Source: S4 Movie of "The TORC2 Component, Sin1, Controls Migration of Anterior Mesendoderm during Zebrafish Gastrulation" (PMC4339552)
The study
The authors lower the function of sin1, which encodes a core component of the TORC2 kinase complex, by injecting translation-blocking morpholinos into zebrafish embryos, and examine cell migration during gastrulation. The dose is reduced so that embryos survive through gastrulation, so the loss of function is probably partial.

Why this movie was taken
To follow endodermal cells, which lie on the surface of the yolk syncytial layer, as a comparison with the prechordal plate. Embryos are Tg(-1.8gsc:GFP), in which GFP (shown in grey) labels the prechordal plate, the notochord and dorsal endodermal cells. Left panel (MoCtl): control morpholino. Right panel (MoSin1): sin1 morpholino. Coloured dots and lines are overlaid tracks of individual endodermal cells; the paper does not explain the individual colours. The printed clock runs from 00:00 to 01:16, apparently hours:minutes, which fits about 2 min per frame. No scale bar is visible, and the orientation is not labelled.

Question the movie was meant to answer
How do endodermal cells move during gastrulation in control and sin1 morphant embryos, in speed and in straightness of path?

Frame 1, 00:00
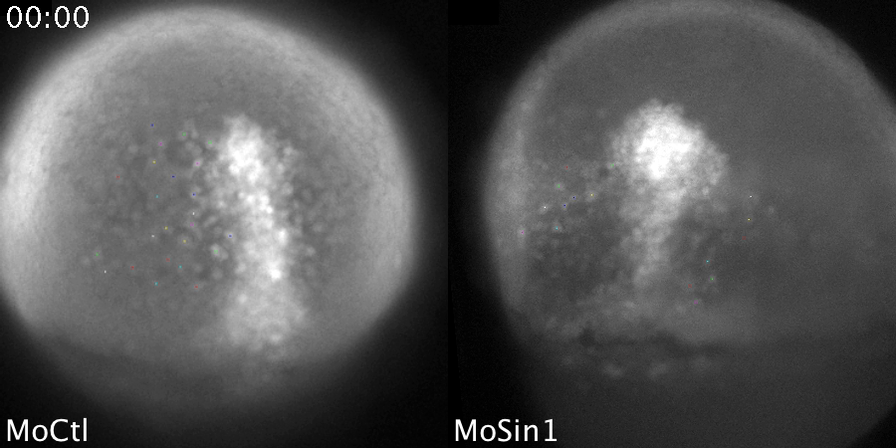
Two zebrafish gastrulae are laying down their dorsal axis over the yolk. gsc:GFP marks the midline axial mesoderm, with the prechordal plate leading, probably toward the animal pole at the top, and the notochord precursors extending behind it to the margin. Flanking this tissue, GFP-positive endodermal cells lie as separate, scattered cells, as expected for cells that crawl individually on the yolk syncytial layer, whereas the prechordal plate is known to migrate as a cohesive group. In other work, early endodermal cells show a Rac1- and actin-dependent, low-persistence walk that disperses them, and later migrate in a more directed way. Sin1 is a core subunit of TORC2, which phosphorylates AGC kinases such as Akt and influences actin and Rac in several cell types. Partial Sin1 loss might therefore alter protrusion, and with it cell speed or path straightness.

Both embryos have already internalised their axial and endodermal cells. The control axis is a long, fairly narrow band; the morphant has a broad, compact anterior mass with a thinner, dimmer stalk. That could reflect impaired migration or extension, but a difference in stage or viewing angle could also produce it. The tracks are still single points, so this frame gives starting positions and says nothing yet about motility.

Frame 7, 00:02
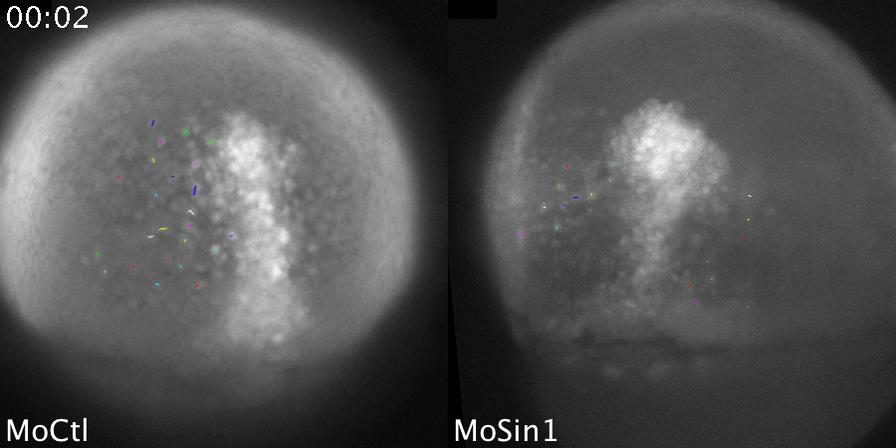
The endodermal cells are already moving individually over the yolk syncytial layer. In the control, nearby cells take their first steps in different directions, some roughly parallel to the axis and others across it, and some cover several times the distance of their neighbours. A shared tissue flow or whole-embryo drift should displace neighbours alike, so this scatter fits each cell crawling with its own protrusions, probably Rac- and actin-driven, although localisation error contributes to the shortest steps.

In the morphant, most tracked cells have barely left their starting points, with one clear sideways step to the left of the axis. Weaker protrusive drive after Sin1 loss could explain this, but one two-minute step from fewer cells, in images that seem to have been realigned, is weak evidence. Straightness cannot be judged from a single step.

The prechordal plate and notochord precursors keep essentially the same shape in both embryos, as expected for tissue-scale movements that take longer to show.

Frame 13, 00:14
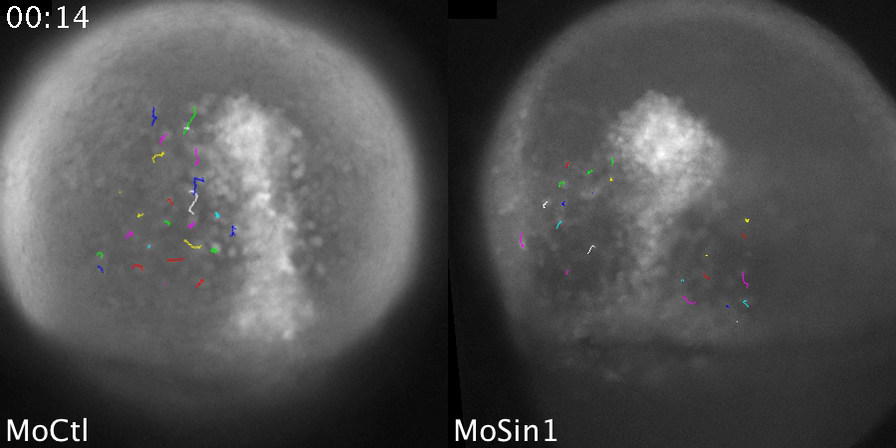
The endodermal cells now show how they move: short runs broken by turns, with each cell going its own way. In the control, several cells beside the anterior axis step animalward for successive frames. One of them then turns sharply toward the axis, while close neighbours nearer the notochord precursors fold back on themselves and gain almost no ground. Such switching suggests that each cell repeatedly builds and loses its leading protrusion, as expected for low-persistence, Rac1-dependent crawling, though neither protrusions nor Rac activity can be seen here.

Morphant cells are motile too, on both sides of the axis, with bent or hooked paths like many in the control; their poor first step was therefore not a standstill. But they are slower: followed over the same minutes, a morphant cell covers on average a little under half the path of a control cell. The two embryos' outlines differ by only about a tenth in size, so magnification does not explain this. Weaker protrusion after Sin1 loss is a likely cause; stage or temperature could also contribute.

The control prechordal plate has advanced visibly animalward, roughly three times as far as the morphant plate. With one embryo of each kind and different viewing angles, a collective-migration defect is suggested, not shown.

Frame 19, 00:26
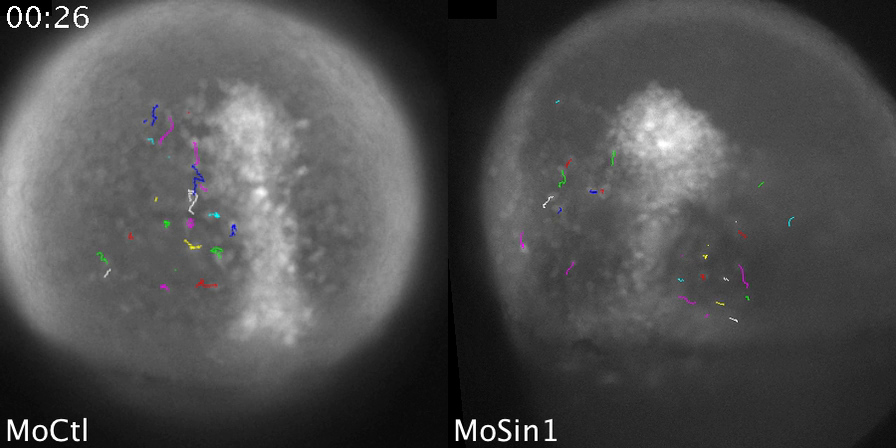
The control endoderm keeps exploring rather than advancing. Beside the notochord precursors, one cell retraces its own path into a tangled loop and another doubles back on its earlier run; both have been followed for many minutes yet end close to where they began. A third, nearer the margin, reverses and then runs toward the axis, this time gaining real ground. Low persistence now looks like real behaviour rather than a product of short tracks. Each cell probably keeps replacing its leading protrusion, with Rac1 and actin the likely drivers.

Morphant cells also keep moving: some extend their paths animalward, others run sideways nearer the margin. Their paths are mostly short and gently bent, with fewer tight loops. Over equal times they again cover less ground along their paths, about 60% of the control, so the short paths reflect slower crawling and not only tracks that ended early.

The control prechordal plate advances again, about twice as far as the morphant plate, while the axis behind it keeps its width. The morphant plate stays broad, adding modest support for slowed collective migration.

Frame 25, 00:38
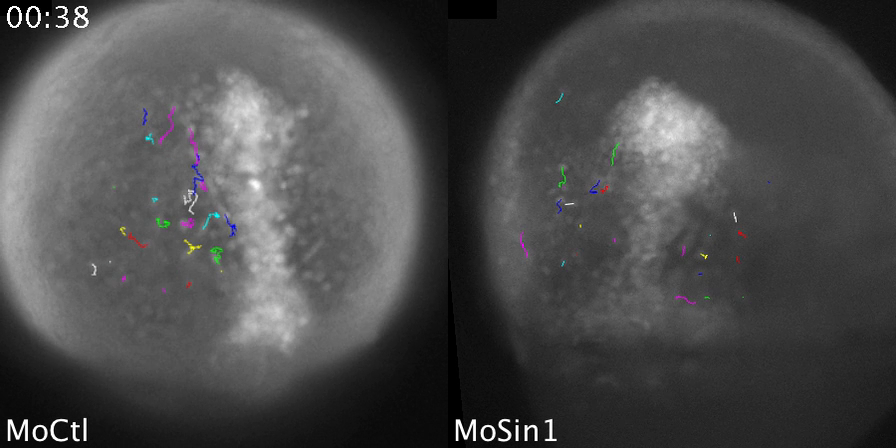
Control endodermal cells switch between lingering and running. Beside the notochord precursors, two neighbours that had hardly left their starting places now break into nearly straight runs: one heads away from the axis and marginward, the other animalward. Such opposed departures are hard to explain by shared tissue flow. They suggest that each cell occasionally stabilises one leading protrusion, probably by sustained local Rac1 and actin activity. Nearby cells remain in tangled loops, so this is not a general switch to directed migration.

Sin1 morphant cells turn too. Beside the prechordal plate, one doubles back and then heads animalward, while a close neighbour makes a small hooked path. Turning therefore survives Sin1 loss. Among cells followed for equal times, however, morphant paths are again about half as long, and fewer of them fold back on themselves; few cells can be compared, as several tracks on the other flank have ended.

The control prechordal plate again advances about twice as far as the morphant plate, whose broad mass gains only a little. Single-cell crawling and collective migration thus both look slowed in the morphant, so the plate is not clearly the more affected tissue.

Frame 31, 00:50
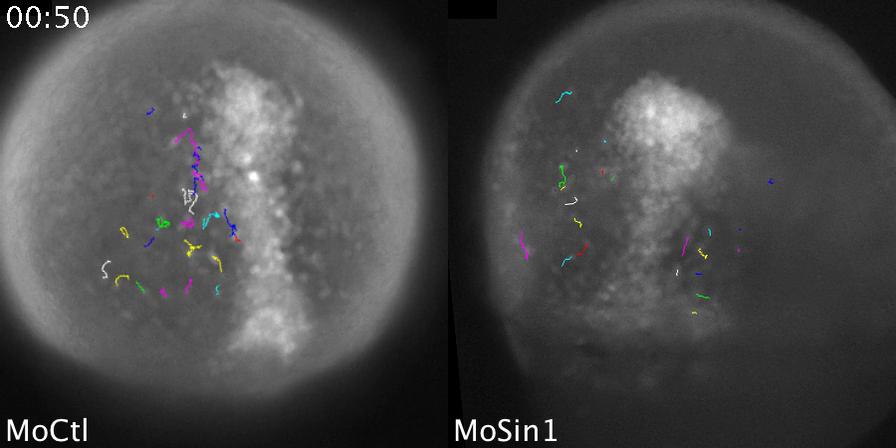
Endodermal cells continue their run-and-turn walk in both embryos. In the control, one cell that had climbed animalward beside the anterior axis turns sharply away from the axis and back marginward, while its close neighbour edges on animalward. Nearer the margin, another makes a quick animalward run and then slows. The tangled cells beside the notochord precursors gain almost no ground. Divergent behaviour in such close cells again favours cell-autonomous loss and rebuilding of the leading protrusion, probably with Rac1 and actin, over a shared guidance cue.

In the Sin1 morphant, the cell that had hooked beside the prechordal plate makes a brisk animalward run before its track ends; on the same flank, two cells nearer the margin run toward the axis and animalward together. Partial Sin1 loss therefore still permits runs and turns. Morphant cells come closer to control speed than before, with too few comparable cells to tell whether the difference has gone.

The control prechordal plate still advances nearly twice as far as the morphant plate, although it is slowing, while the morphant keeps the small, even advance it has made in each earlier interval. The lag of the morphant plate therefore widens a little further.

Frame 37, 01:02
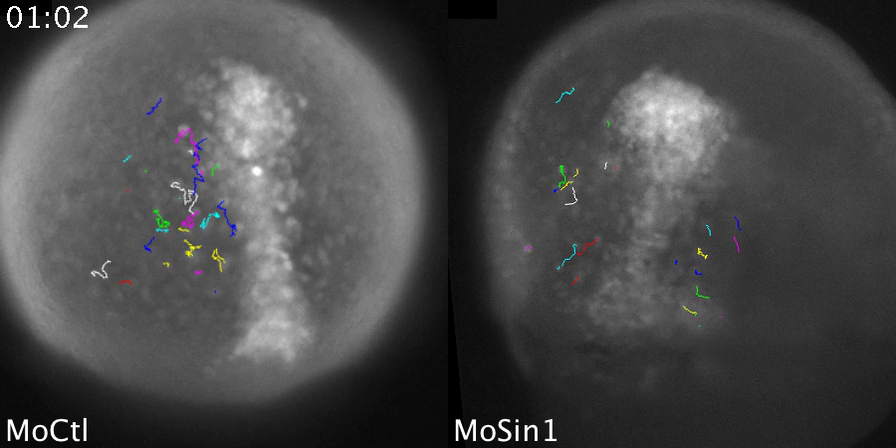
Single-cell run-and-turn migration persists in both embryos. In the control, one cell long tangled beside the axis breaks out in a brief run away from it, then slows. A neighbour nearer the notochord precursors first turns away from the axis and then hooks animalward, while another reverses marginward. Lingering therefore looks like a temporary motile state, probably reflecting repeated loss and rebuilding of a Rac1- and actin-driven leading protrusion.

Morphant endodermal cells also run and turn. Near the margin, one switches from moving toward the axis to moving animalward; farther from the axis, two neighbours travel animalward along nearly parallel, fairly straight paths. On the other flank, two cells extend their long paths animalward and toward the axis. These could reflect a shared cue or local tissue flow as well as persistent crawling. Over this interval the comparable cells of the two embryos move equally fast, so the morphant cells are not locked into slow crawling.

The control prechordal plate has slowed to about the pace that the morphant plate has kept throughout. The control axis lengthens slightly at its marginal end, consistent with continued extension, but this interval adds no clear evidence for a collective-migration defect.

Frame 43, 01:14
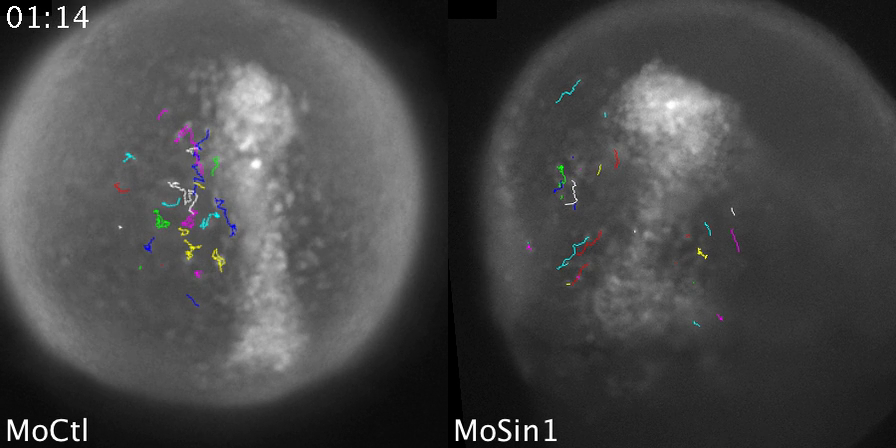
Endodermal cells in both embryos keep alternating runs and turns, and newly followed control cells bear on the question of straightness. Near the margin, one makes a steady, almost straight run toward the axis and marginward. Another, beside the notochord precursors, lingers, runs away from the axis, then slows; a third, farther out, hooks animalward. Older tangled neighbours barely advance. Some control cells thus look as straight as morphant ones when followed briefly, but on average, over equal times, morphant paths remain the straighter.

In the morphant, a cell beside the prechordal plate runs animalward, and several nearer the margin move animalward and toward the axis. The motility machinery, probably Rac1- and actin-based protrusion, therefore still works after partial Sin1 loss, but again more slowly: comparable morphant cells cover about half the path of control cells. Similar headings could also reflect a shared cue or tissue flow, which would itself straighten the paths of slow cells.

The morphant prechordal plate keeps edging animalward at its usual pace, while the control plate has almost stopped, so the distance by which the morphant lags shrinks slightly.

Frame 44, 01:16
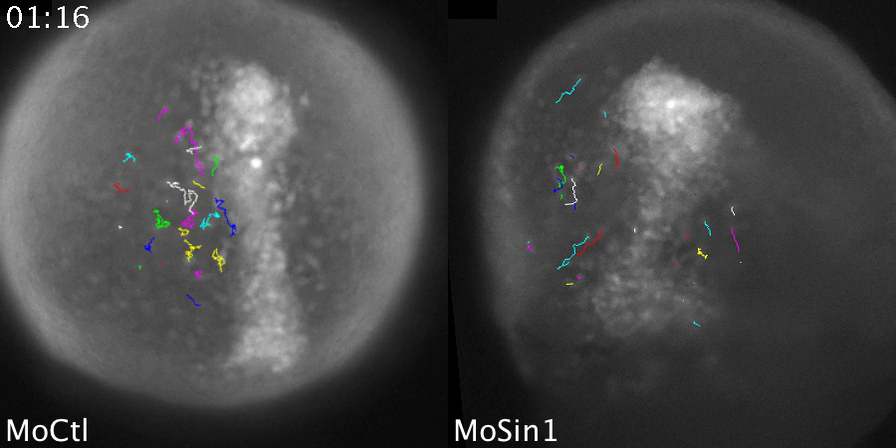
Endodermal cells make little visible progress in this last two-minute step. Most tracked control cells, including those lingering beside the notochord precursors, stay almost where they were, and the morphant paths show no clear new run or turn. One long path in the control and two near the morphant margin have gone because their tracks ended, so they do not show cells stopping or reversing.

Over the whole movie, Sin1-depleted endodermal cells remain motile and still run and turn, but they crawl about 40% more slowly than control cells compared over equal times. Their paths are also straighter, so net displacement after about 12 minutes is similar. Fewer or weaker protrusions, and so fewer changes of direction, could explain both; drift with surrounding tissue, which matters more for a slow cell, could also straighten paths. Protrusions and Rac1 activity are not visible here.

Both prechordal plates are essentially unchanged in this step. The morphant plate has advanced a little over half as far as the control plate, a lag much like the drop in endodermal cell speed. Partial TORC2 loss may therefore slow a process common to both tissues, probably protrusion; stage or viewing angle could also contribute in this single pair of embryos.

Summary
Endodermal cells crawl individually over the yolk syncytial layer, while the prechordal plate advances as a group and the notochord precursors extend behind it. From 00:02, neighbouring control endodermal cells step in different directions. By 00:14 they show short runs and turns, and by 00:26–00:38 some have tangled paths while neighbours break into straight runs. Cells probably keep replacing a leading protrusion driven by Rac1 and actin, although neither is visible. Sin1 morphant cells also run and turn from 00:14 onward, but more slowly and along straighter paths; several head animalward or toward the axis.

The control prechordal plate advances fastest at first, slows steadily and almost stops after about 01:00; its axis lengthens and narrows by about a fifth. The morphant plate advances slowly and evenly to the end. It lags further until about 01:00, then recovers a little, and finishes with just over half the control's advance. Its anterior mass broadens, although the stalk behind it narrows. A second pair of embryos, in a companion movie, shows a similar lag over three hours. Partial TORC2 loss therefore leaves endodermal cells motile but apparently slower, alongside a slower plate.

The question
The movie answers this for one embryo of each kind. Compared over the first 12 minutes of each track, morphant endodermal cells cover about 40% less path per unit time than control cells. The difference is clear early (00:02–00:38) and late (01:02–01:14), but absent at 00:50–01:02. It is found on both flanks of the morphant and at matched distances from the axis, and the roughly 10% difference in the embryos' apparent size is too small to explain it.

Morphant paths are straighter: net displacement divided by path length over 12 minutes is about 0.75, against 0.5 in the control, so net displacement is similar. This is less secure than the speed difference, because track positions are coarse for slow cells and tissue drift may straighten their paths. Stage, viewing angle and embryo-to-embryo variation remain possible causes of both.

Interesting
1. Slower yet straighter cells suggest that Sin1 loss removes turns as well as speed. In a companion movie, morphant prechordal plate cells look rounder, with fewer extensions than the control cell; endodermal cells may share this, with fewer competing protrusions meaning fewer turns. Moderately sure of the behaviour, unsure of the cause. Test: image actin and Rac1 activity in endodermal cells, with equally long tracks in several stage-matched embryos.

2. Morphant cells on both flanks drift animalward throughout, and those on one flank clearly also approach the axis, whereas control cells after 00:50 show no net animalward drift. This fits convergence or carriage by surrounding tissue better than autonomous guidance alone. Low confidence, few cells. Test: track endoderm, overlying mesoderm and yolk nuclei together.

3. A very bright, compact spot stands out in the control axis behind the prechordal plate from about 00:26 and moves animalward until 01:16; a second brightens just ahead of it from about 00:44. They could be strongly expressing, rounded or dying cells; 50 minutes makes a single mitosis unlikely. Moderately sure that the first is one object, unsure what it is. Test: nuclear and membrane labels with an apoptosis reporter.

